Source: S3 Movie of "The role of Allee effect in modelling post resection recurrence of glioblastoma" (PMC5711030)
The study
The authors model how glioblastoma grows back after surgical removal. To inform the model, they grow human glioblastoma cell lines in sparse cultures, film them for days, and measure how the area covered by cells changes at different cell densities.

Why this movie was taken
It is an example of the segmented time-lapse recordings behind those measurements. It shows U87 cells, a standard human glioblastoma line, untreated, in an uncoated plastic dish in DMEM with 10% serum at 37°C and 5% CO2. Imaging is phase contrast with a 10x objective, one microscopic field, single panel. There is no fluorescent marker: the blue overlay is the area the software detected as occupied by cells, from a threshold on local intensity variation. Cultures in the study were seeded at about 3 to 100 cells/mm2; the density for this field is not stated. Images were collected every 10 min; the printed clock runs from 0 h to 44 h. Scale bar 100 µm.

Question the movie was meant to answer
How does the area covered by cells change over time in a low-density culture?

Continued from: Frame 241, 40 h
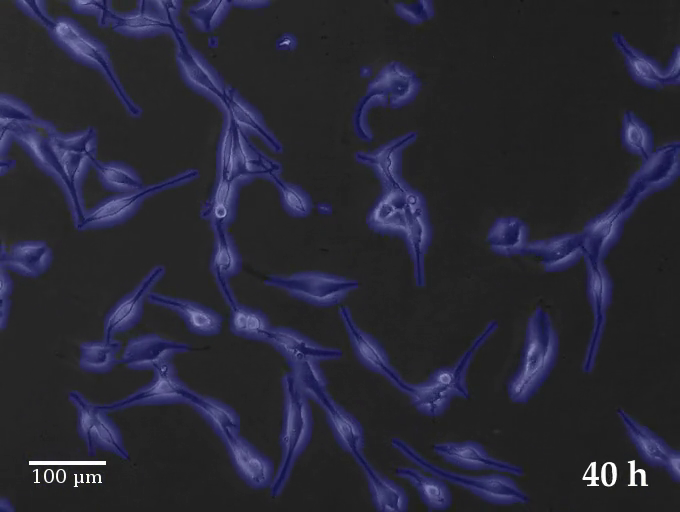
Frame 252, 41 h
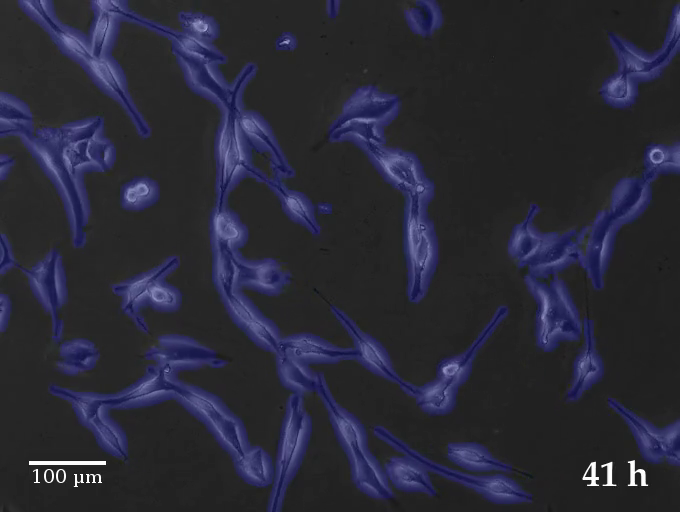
One more cell divides here, trading a long footprint for two compact daughters, yet spreading elsewhere carries covered area from about 25% to 26% of the field. At left, a spindle with a process of about 100 µm becomes a smooth sphere within roughly 20 min, briefly leaving a small remnant of its process. About 40 min later it is a figure eight, and its daughters are still rounded at 41 h. The cell beside it leaves, joins the left cluster and re-spreads.

The bright doublet left of centre lengthens into two bodies lying end to end in its chain, which supports division without the daughters leaving contact. A nearby spindle bridges this chain and the cell below for about half an hour, then releases its far end and compacts against the chain, probably by myosin contraction on the remaining adhesion.

At right, the branched chain's lower cell crawls away on a thinning tether while the crescent cell docks. Higher up, a compact cell becomes a bright sphere, possibly entering mitosis.

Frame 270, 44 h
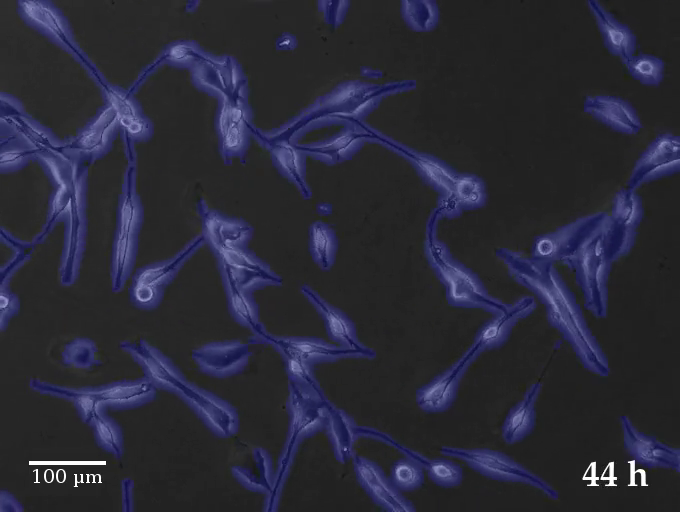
At least three divisions occur here, one of them as a chain comes apart, and covered area still rises, from about 26% to 27% of the field. In the long chain left of centre, the contact parts by 43 h as the cell just above the gap rounds up; it is two-lobed within about an hour. Pre-mitotic loss of adhesion could have weakened the link, though tension could also. In the upper-left chain, another spindle rounds and becomes a figure eight within about half an hour. At the upper end of the branched chain, the bright sphere seen at 41 h cleaves after 42 h; its halves stay paired for more than an hour, then flatten against the chain. The left daughters born near 41 h lose their doublet shape within about half an hour, and one probably becomes the free spindle there.

The upper and central chains join, then extend to the spindle below, so the network reforms elsewhere. Other spheres, including one on the branched chain, may be entering mitosis.

I now count roughly 60 cells, about twice the 0 h number, and covered area has also roughly doubled, from about 13%. There is no plateau: growth averages only about 4 to 5% per interval, so single intervals are easily masked by rounding, retraction and overlap.

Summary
U87 cells crawl by extending actin-driven fronts and withdrawing their rears, while serum keeps them cycling. Covered area therefore reflects cell number, spreading per cell and overlap.

At 0 h, roughly 30 mostly spindle-shaped cells occupied separate patches of plastic. Over hours they reversed, compacted and re-extended; one glided about 100 µm in under 3 h. Probable divisions began within the first 3 h and recurred in clusters: near 4 to 5 h, 9 to 20 h and 29 h onward, with none clearly seen between about 21 and 28 h. Each dividing cell first gave up its footprint, and most daughters re-spread within one to two hours, some far later.

From 9 h, cells joined end to end into chains that repeatedly broke and re-formed. By 44 h there were roughly 60 cells, many in branched clusters. Some cells also crossed the field edges, so division is probably the main source of this increase, not necessarily the only one.

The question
Covered area rises unevenly but persistently: the detected area is about 13% of the field at 0 h, 16% at 14 h, 22% at 24 h, 23% at 34 h and 27% at 44 h, with no plateau. It is flat for the first 3 h, and brief dips coincide with retraction and mitotic rounding. The gain is close to steady, about 0.3% of the field per hour, so relative growth slows: an apparent doubling time near 32 h in the first half and nearer 55 h in the second. Area and cell number both roughly double, so proliferation probably explains most of the gain, with little change in average area per cell. Overlap in chains and edge traffic could contribute to the later slowing.

The movie answers the question for this field. The mask includes halos, so absolute values are too high, and one field cannot establish how growth depends on density.

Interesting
1. Cells gather into end-to-end chains despite free plastic (14, 34 and 44 h). This could reflect cell-cell adhesion or guidance along neighbours' processes. I am confident of the chains, but not that they exceed chance. Compare contact lifetimes with simulated random walkers, then block N-cadherin.

2. Extended cells can collapse within about 20 min to half an hour without dividing, sometimes onto a contacting tip (18, 28 and 40 h). Myosin contraction after adhesion release is plausible; contact inhibition of locomotion may explain some cases. I am confident of the collapse, but unsure of the trigger. Image myosin and paxillin, and inhibit ROCK.

3. Some divisions were slow or incomplete. Two cells stayed compact for about 3.5 and 8 h before cleaving. One's daughters re-spread only about 18 and 24 h later, so death is unlikely; the other's merged into one outline after about 9 h. Cells near 11.5 and 34 h furrowed, then became single outlines, as in failed cytokinesis, though overlap could mimic it. In other cells, prolonged mitosis can arrest daughters through p53 (PMC4946878). I am confident of the delays, not their cause. Add live DNA, cell-cycle and membrane reporters.

